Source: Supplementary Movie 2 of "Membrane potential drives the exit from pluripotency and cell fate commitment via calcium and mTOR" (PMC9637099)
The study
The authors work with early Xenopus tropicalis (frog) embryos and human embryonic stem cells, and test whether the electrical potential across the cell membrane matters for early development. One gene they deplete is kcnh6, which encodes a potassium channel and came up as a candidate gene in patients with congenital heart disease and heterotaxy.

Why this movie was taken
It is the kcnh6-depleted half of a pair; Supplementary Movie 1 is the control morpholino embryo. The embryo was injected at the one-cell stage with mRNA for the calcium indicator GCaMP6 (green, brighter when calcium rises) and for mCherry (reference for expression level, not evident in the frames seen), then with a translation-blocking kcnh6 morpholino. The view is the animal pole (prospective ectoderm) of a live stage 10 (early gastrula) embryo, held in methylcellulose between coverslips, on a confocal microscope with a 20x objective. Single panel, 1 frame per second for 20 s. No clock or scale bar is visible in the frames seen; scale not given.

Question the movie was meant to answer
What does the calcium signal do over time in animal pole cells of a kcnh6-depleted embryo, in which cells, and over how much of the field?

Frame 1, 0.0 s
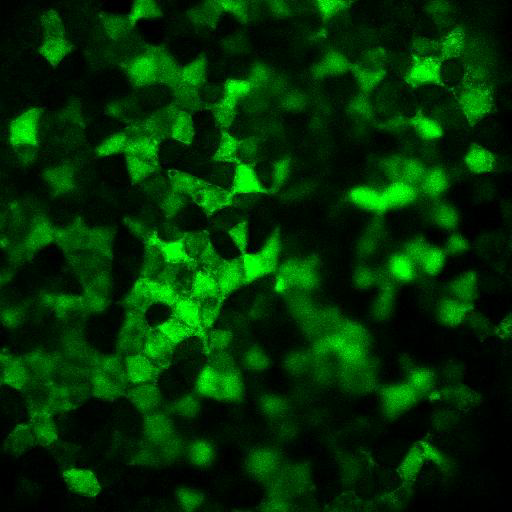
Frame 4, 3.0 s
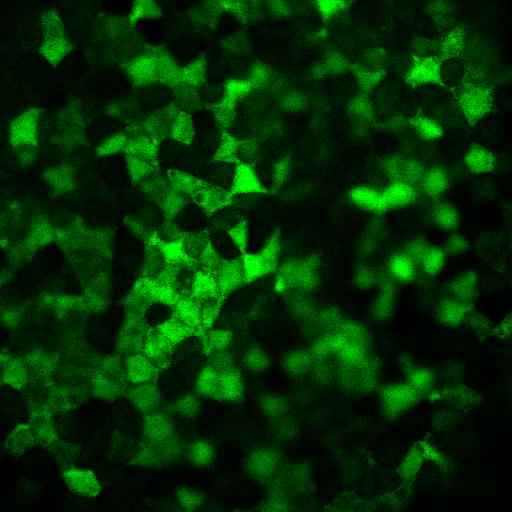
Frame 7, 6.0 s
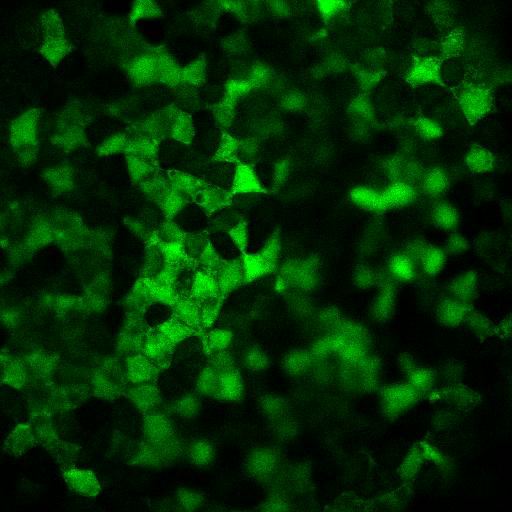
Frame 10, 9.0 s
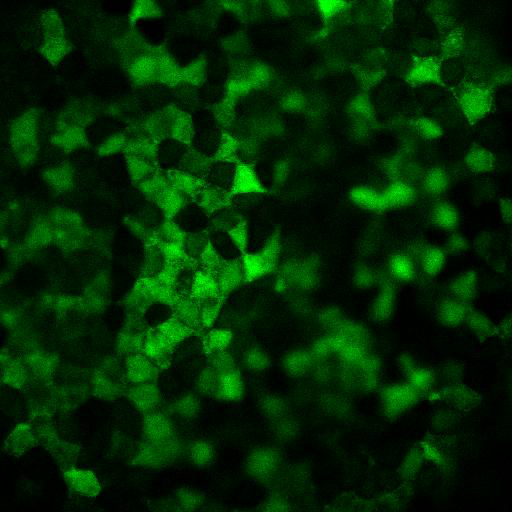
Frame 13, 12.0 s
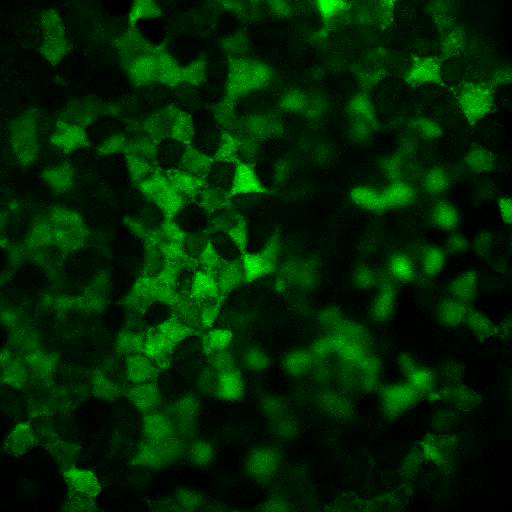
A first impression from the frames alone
Shared calcium decline looks like recovery from something that happened before recording began. The frames show most bright cells dimming together without a front, while a minority brighten under the same illumination. The earlier measurements found that the loss accelerates and that the control total stays nearly level. Simple bleaching predicts a slowing loss and should not spare the risers. The Kcnh6-depleted tissue may therefore be relaxing from a raised state set off by mounting, compression or light onset. If so, the high initial signal is a stimulus response that depolarized cells exaggerate and not their resting level. The prior stimulus and the channel link are inference.

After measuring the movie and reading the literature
Depleted frog ectoderm's calcium falls across the field
In the one kcnh6-depleted frog embryo filmed, calcium-indicator light falls by 36% in 20 seconds, with 204 of 296 bright cell-sized regions dimming by over a fifth and 45 brightening. Nothing in the movie shows what raised the calcium or what ended it.

The untested part comes first. There is one depleted embryo, filmed for 20 s without mCherry, and no test of mounting, light or calcium channels. The cause of the fall cannot be decided here.

The fall itself is real. Mean indicator light drops 36%, frame by frame. Of 296 bright cell-sized regions, 204 lose more than a fifth and 45 gain more than a fifth. All 16 large blocks of the field decline, which independent changes would rarely give (p = 0.0001); the control's 5% loss is within chance. The specimen stays still and nearly as sharp. Quiet control tissue loses 3%, though quiet depleted tissue loses about 15%, perhaps scattered light or real calcium. Removing a 10% bleach leaves a 27% fall. Faster bleaching of calcium-bound indicator remains open.

Falling cells are not special to the depleted embryo: 42 of 79 active control regions also fall over 20%, but 20 of 79 rise, and the total stays level. In the depleted embryo the falling area grows from 9% to 23% while the rising area shrinks. I infer the end of one broad, loosely shared version of the tissue's usual transient. Against a simple multiplication of control events, depleted regions fall more slowly at matched brightness (-0.061 against -0.081 per frame). I had first written that the rates match; that was wrong.

The first reader's raised starting state is supported, because the signal is high in frame 1. The proposed trigger is not. The curve has a shoulder, which suits a fall just starting better than the tail of a response minutes old, but a held plateau or preview light would fit, and indicator cooperativity can make such a shape. Acceleration also occurs in bright control pixels. 'Without a front' is untested for fast fronts: only an added 6 s crossing was clearly recovered.

The paper says transients spread and extinguish and occurred in all embryos. It plots peak intensity and area, not time. Fig. 3f is two-valued, about 11 of 15 depleted and 2 of 13 control embryos near full coverage, which suggests tissue-wide episodes; my thresholds place this movie at 53-76%, so the pair does not confirm it. Fig. 5 and the supplementary legends contain no calcium imaging. Touch-evoked frog waves and squeeze-evoked fly waves make the mounting caution reasonable.

Verdict: decline confirmed in one embryo; relaxation from a raised state supported; trigger and exaggerated response untested.

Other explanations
1. Response to mounting or compression (the first reader's cause), about 20%. For: pushing Xenopus chordamesoderm gives calcium waves gone within a minute (PMC2814847). Against: the fall gathers pace during the recording (falling area 9% to 23%), so a trigger minutes earlier needs a held plateau; the 1 control movie, mounted the same way, has no significant net fall. A response exaggerated by depolarisation would still fit; it needs a varied-delay test, not available. The Methods passage gives no mounting-to-recording delay.
2. Light onset, about 12%. For: the decline starts near frame 1. Against: the signal is already high in frame 1. Preview light is unrecorded, and no dose test exists.
3. Chance coincidence or choice of a showy movie, about 10%. Against: p = 0.0001 for 16 large blocks. For: one movie, starting at or near its own peak.
4. Bleaching or focus as the main cause, about 5%. Against: 45 of 296 regions rise, the curve accelerates, control quiet tissue loses 3%. For: quiet depleted tissue loses about 15%, and calcium-bound indicator could bleach faster; without mCherry this cannot be settled.
The remaining few per cent is a steadily raised level drifting down for another reason. Acceleration does not exclude relaxation, since cooperative or near-saturated GCaMP6 turns a smooth calcium decay into a slow-then-fast fall (established knowledge).

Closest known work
Nearest: PMC9637099 (source, opened). Same tissue; transients that spread then extinguish, enlarged by kcnh6 loss. Left as new: the measured net fall over 20 s in 1 embryo, with 204 of 296 regions falling and 45 rising.
PMC2814847 (opened, passages): 10-90 s flashes and touch-evoked waves gone within a minute in Xenopus chordamesoderm; different tissue, no depolarisation.
PMC10918254 (opened, passages): GCaMP6 waves after wounding, better developed in gastrulae; needs a wound and shows a wave front.
PMC6831629 (opened, passages): spontaneous L-type-linked transients in dorsal ectoderm, noggin and Trpc1; no kcnh6.
PMC4980486 (opened, passages): fly wing-disc waves seen in vivo only in squeezed larvae; precedent for the mounting caution, slower and another organism.
PMC8601605 (abstract only): fly tissue with spikes, local transients, waves and a global state.
Leclerc et al. 2000 was seen only as a citation.

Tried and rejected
My first version said depleted and control cells fall at the same rate; that used over-segmented, unmatched regions. Matched for brightness, depleted regions fall more slowly, and the claim is withdrawn. Local clustering of onset is also withdrawn. Fast fronts: test too weak. Onset-time extrapolation: logistic and Gaussian fit equally well and imply different histories. Starting-level bins: biased by selection, since bright control regions fall too. Drift, duplicates, saturation: too small. Synthetic bleach added to control and removed from the depleted movie. One segmentation script failed.

